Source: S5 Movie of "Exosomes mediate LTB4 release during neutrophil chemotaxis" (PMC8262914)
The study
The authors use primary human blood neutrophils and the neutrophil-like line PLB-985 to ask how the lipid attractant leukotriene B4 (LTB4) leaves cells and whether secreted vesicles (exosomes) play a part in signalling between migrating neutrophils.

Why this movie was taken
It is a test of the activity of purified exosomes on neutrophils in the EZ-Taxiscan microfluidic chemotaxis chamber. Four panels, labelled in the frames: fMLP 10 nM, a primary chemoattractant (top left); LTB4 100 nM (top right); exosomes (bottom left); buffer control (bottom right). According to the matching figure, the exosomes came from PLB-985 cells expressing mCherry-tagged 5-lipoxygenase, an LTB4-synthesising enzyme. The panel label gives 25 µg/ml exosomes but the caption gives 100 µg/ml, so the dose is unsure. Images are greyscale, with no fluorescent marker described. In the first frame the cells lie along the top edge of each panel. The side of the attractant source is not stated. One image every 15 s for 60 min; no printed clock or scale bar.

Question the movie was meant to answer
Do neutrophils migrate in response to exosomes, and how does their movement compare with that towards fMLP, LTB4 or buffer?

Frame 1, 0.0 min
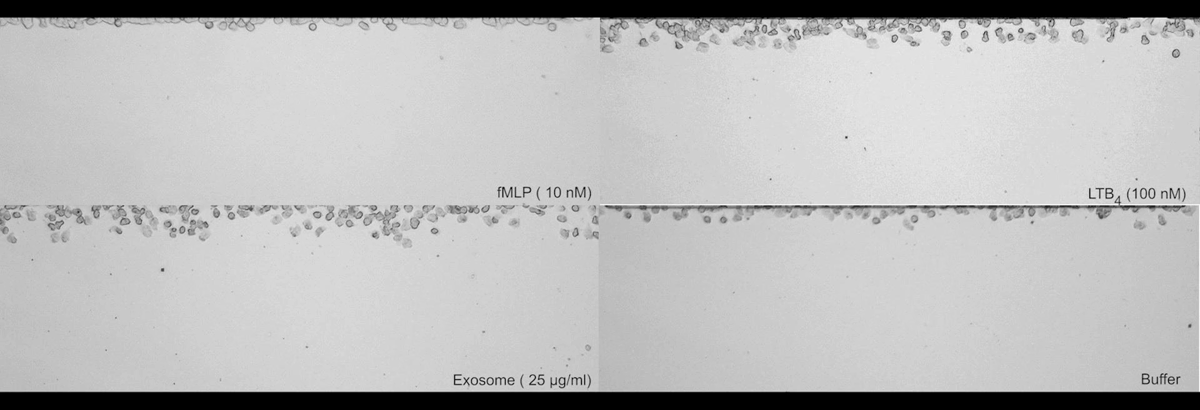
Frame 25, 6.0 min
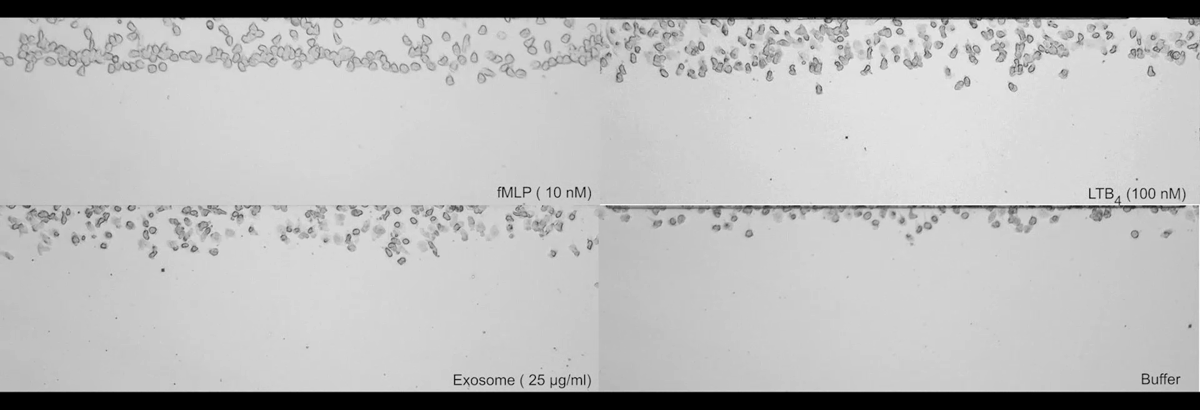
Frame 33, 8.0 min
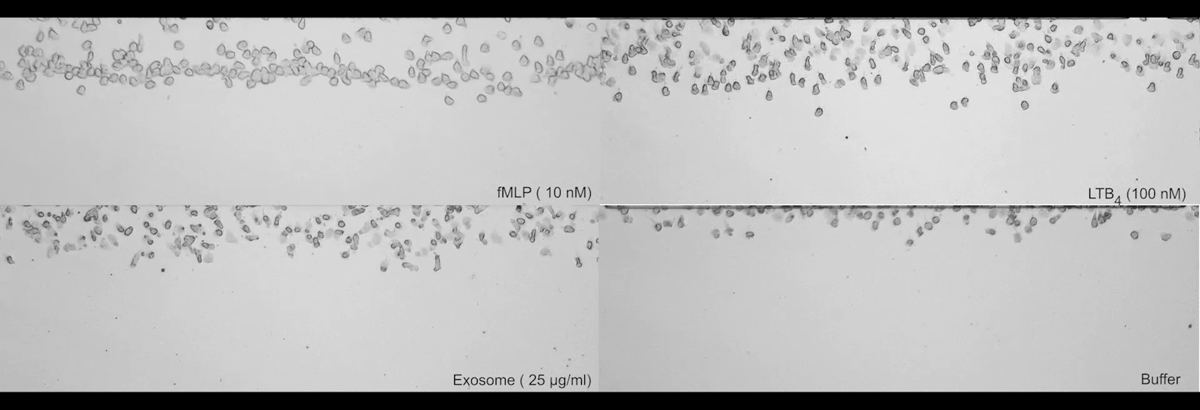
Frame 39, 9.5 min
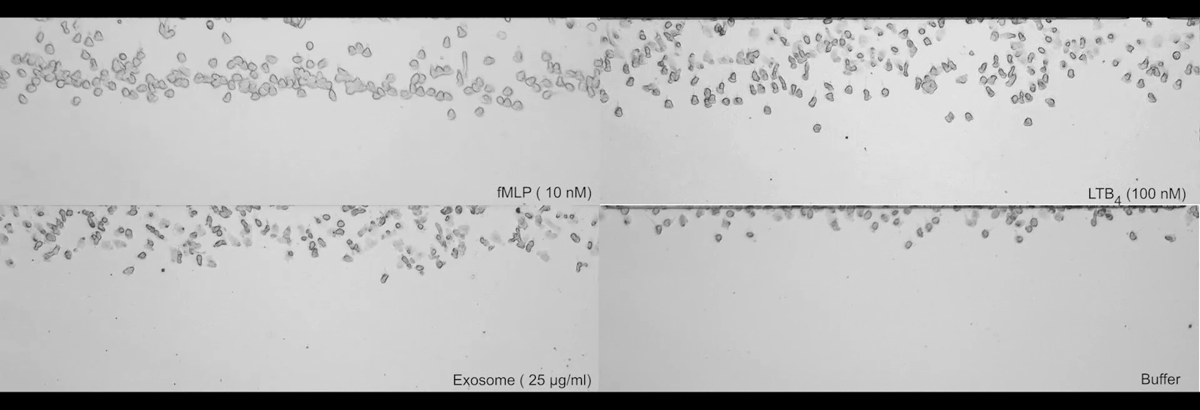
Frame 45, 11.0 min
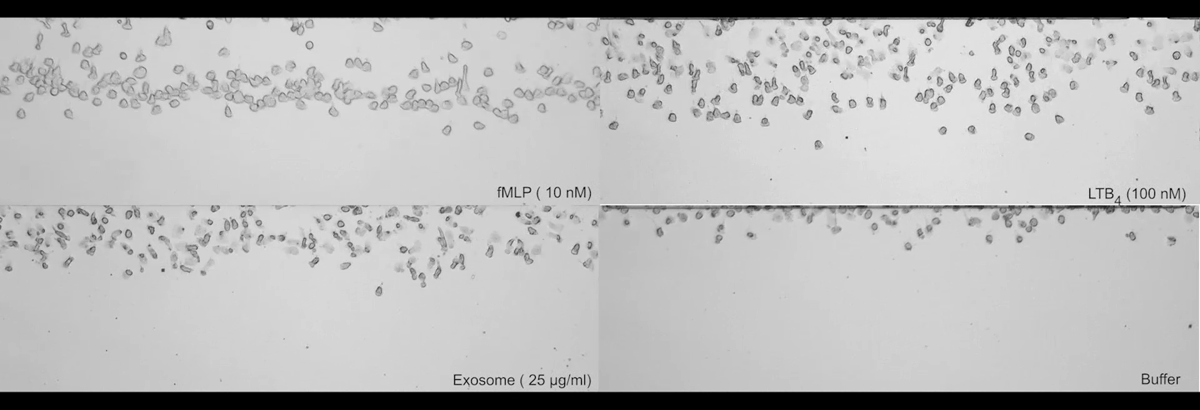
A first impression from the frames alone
Exosome guidance starts late and at the front, while intact vesicles should diffuse slowly across the channel. Frames: exosome-exposed cells gain little until about 12-14 min. The foremost cell becomes persistent first, then a few near it, and parallel advance is shared by about 21 min; LTB4 cells advance within minutes. Established physics: a vesicle of about 100 nm diffuses at only a few square micrometres per second in water, so it spreads roughly 100 micrometres in 15-20 min, while a small lipid crosses a 260 micrometre channel in minutes. Inference: the delay and front-first order fit a slowly arriving particulate cue. Yet cells already guided far from the source might instead sense LTB4 released from vesicles, or vesicles carried in by injection flow. Response timing could therefore separate vesicle-borne from freed LTB4.

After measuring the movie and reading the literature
Late exosome start not repeated in two movies
In this one chamber white blood cells gather speed towards exosomes several minutes later than towards pure LTB4, but the long lag was absent in both other exosome movies opened, so it cannot be read as vesicles diffusing slowly.

Cause is untested here: no attractant was imaged, injection time is not given, and there is no LTB4 dose series.

Neutrophils follow gradients of the lipid LTB4, and the paper asks whether vesicles carrying it can guide them. The first reader saw exosome cells start late and from the front, and suggested that vesicles diffuse slowly across the channel.

The late start is real in this one chamber. Leading exosome cells moved towards the source at 3.8 um/min (n16 tracks) and 3.3 (n21) in the first two 4-min blocks, then 5.5, 7.9 and 9.8. LTB4 leaders were at 11.7 by 4-8 min; buffer leaders stayed below 2. Speed gathers gradually, with no switch at 12-14 min.

The front-first order says little. Cells nearer the source are faster in the LTB4 chamber too, and onset correlates with depth more strongly in LTB4 (0.75) and fMLP (0.79) than in exosomes (0.56). At fixed depth, S5 exosome cells do not speed up with time, but responsive cells leave each depth, so this test is weak.

The deciding check is repetition: the long lag is in 0 of 2 other exosome chambers. In S6, leaders set off at once (7.6 um/min, n15) and pass 80 um at 7.0 min, before the LTB4 chamber beside them (9.0). In S7 they start at about 4 min. Free diffusion of a 100 nm vesicle gives under 0.01% of source concentration over 220 um in 4 min, so S6 suggests freed LTB4, injection flow, or a gradient set before filming. These were not told apart.

Several measurements go against a simple weak-gradient account. Onset does not follow the printed dose. 1 nM fMLP gives no long lag. In S7, cells at fixed depth do speed up between 0-4 and 4-8 min (1.4, n7, to 5.6, n24), as an arriving cue would give, though free LTB4 shows smaller rises. MK886 exosomes still allow slow advance of leaders (2.2-4.1 um/min, n3-8).

I put a weaker effective gradient in this preparation at 50%, timing and loading at 30%, and slow vesicle diffusion at 10%. LTB4 dependence is supported by one blocker chamber and one MK886 chamber; whether LTB4 was inside vesicles is not shown.

Fig 3E plots time-coloured tracks, but the passages read do not discuss onset. The outcome is a caution: response timing here cannot separate vesicle-borne from freed LTB4. Labelled exosomes and a small dye, with injection time recorded, would.

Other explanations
1. Injection time, chamber setup or cell loading, about 30%. For: injection time not stated; frame-1 positions differ; no order by dose; one S5 exosome chamber. Against: exosome cells were already on the terrace. Untested.
2. Intact vesicles diffusing slowly (the finding's reading), about 10%. For: S5 lag; 108 nm particles; early fixed-depth rise in S7. Against: no lag in S6, only about 4 min in S7; no rise at fixed depth in S5 (weak test). Not excluded, as filming may have begun at different times after injection.
3. Slow LTB4 release from, or synthesis in, vesicles, about 8%. For: both proposed in the paper; S7 rise. Against: no lag in S6.
4. Random motility only, about 2%. Against: buffer, LY223982 and MK886 chambers have no sustained front (3 of 3), but with only 1-8 leader tracks each.

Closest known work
Nearest: PMC8262914 (source, opened in passages): same assay and movie; mean speed and CI only. What is left as new is the onset comparison over 3 exosome chambers, which gives no consistent lag.
PMC4711796 (primer on the 2016 version, opened): vesicles spread LTB4; diffusion, transport or lysis left open; no arrival timing.
PMC5789854 (opened in passages): share of neutrophils migrating to free LTB4 rises with dose (6% to 45%, 0.1 to 100 nM); no exosomes, and onset lag against dose not seen in passages read.
PMC9630475 (opened in passages): same chamber, 1 ul attractant injected; no exosomes.
PMC12922757 (opened in passages): exosomal LTB4 synthesis; no exosome diffusion test found.
PMC8262912 (retraction notice for the 2016 version): seen in search only. PMC4704783 could not be opened. A modelling paper I recall was searched for and not found, so it is not used.

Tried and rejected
'Artefact' here means chamber-to-chamber difference that the design does not control; the lag in the pixels is real. Onset against depth rejected as evidence: positive in LTB4 and fMLP too. Raw deepest-cell depth rejected: debris (about 130 and 161 px); moving tracks used from a check. Fixed-depth regression kept as weak. S8 as low-dose control came out against a simple dose account. Two scripts stopped on empty data and were rerun. Track segments are counted, not whole cells; one cell can give several. S6 exosome has 109 tracks against 567 for its LTB4 chamber. Thresholds (4 px/min, 5 um/min, deepest 15%) are my choice and were not varied. No tool calls remain, so dose titration, dye or injection-time tests cannot be added.

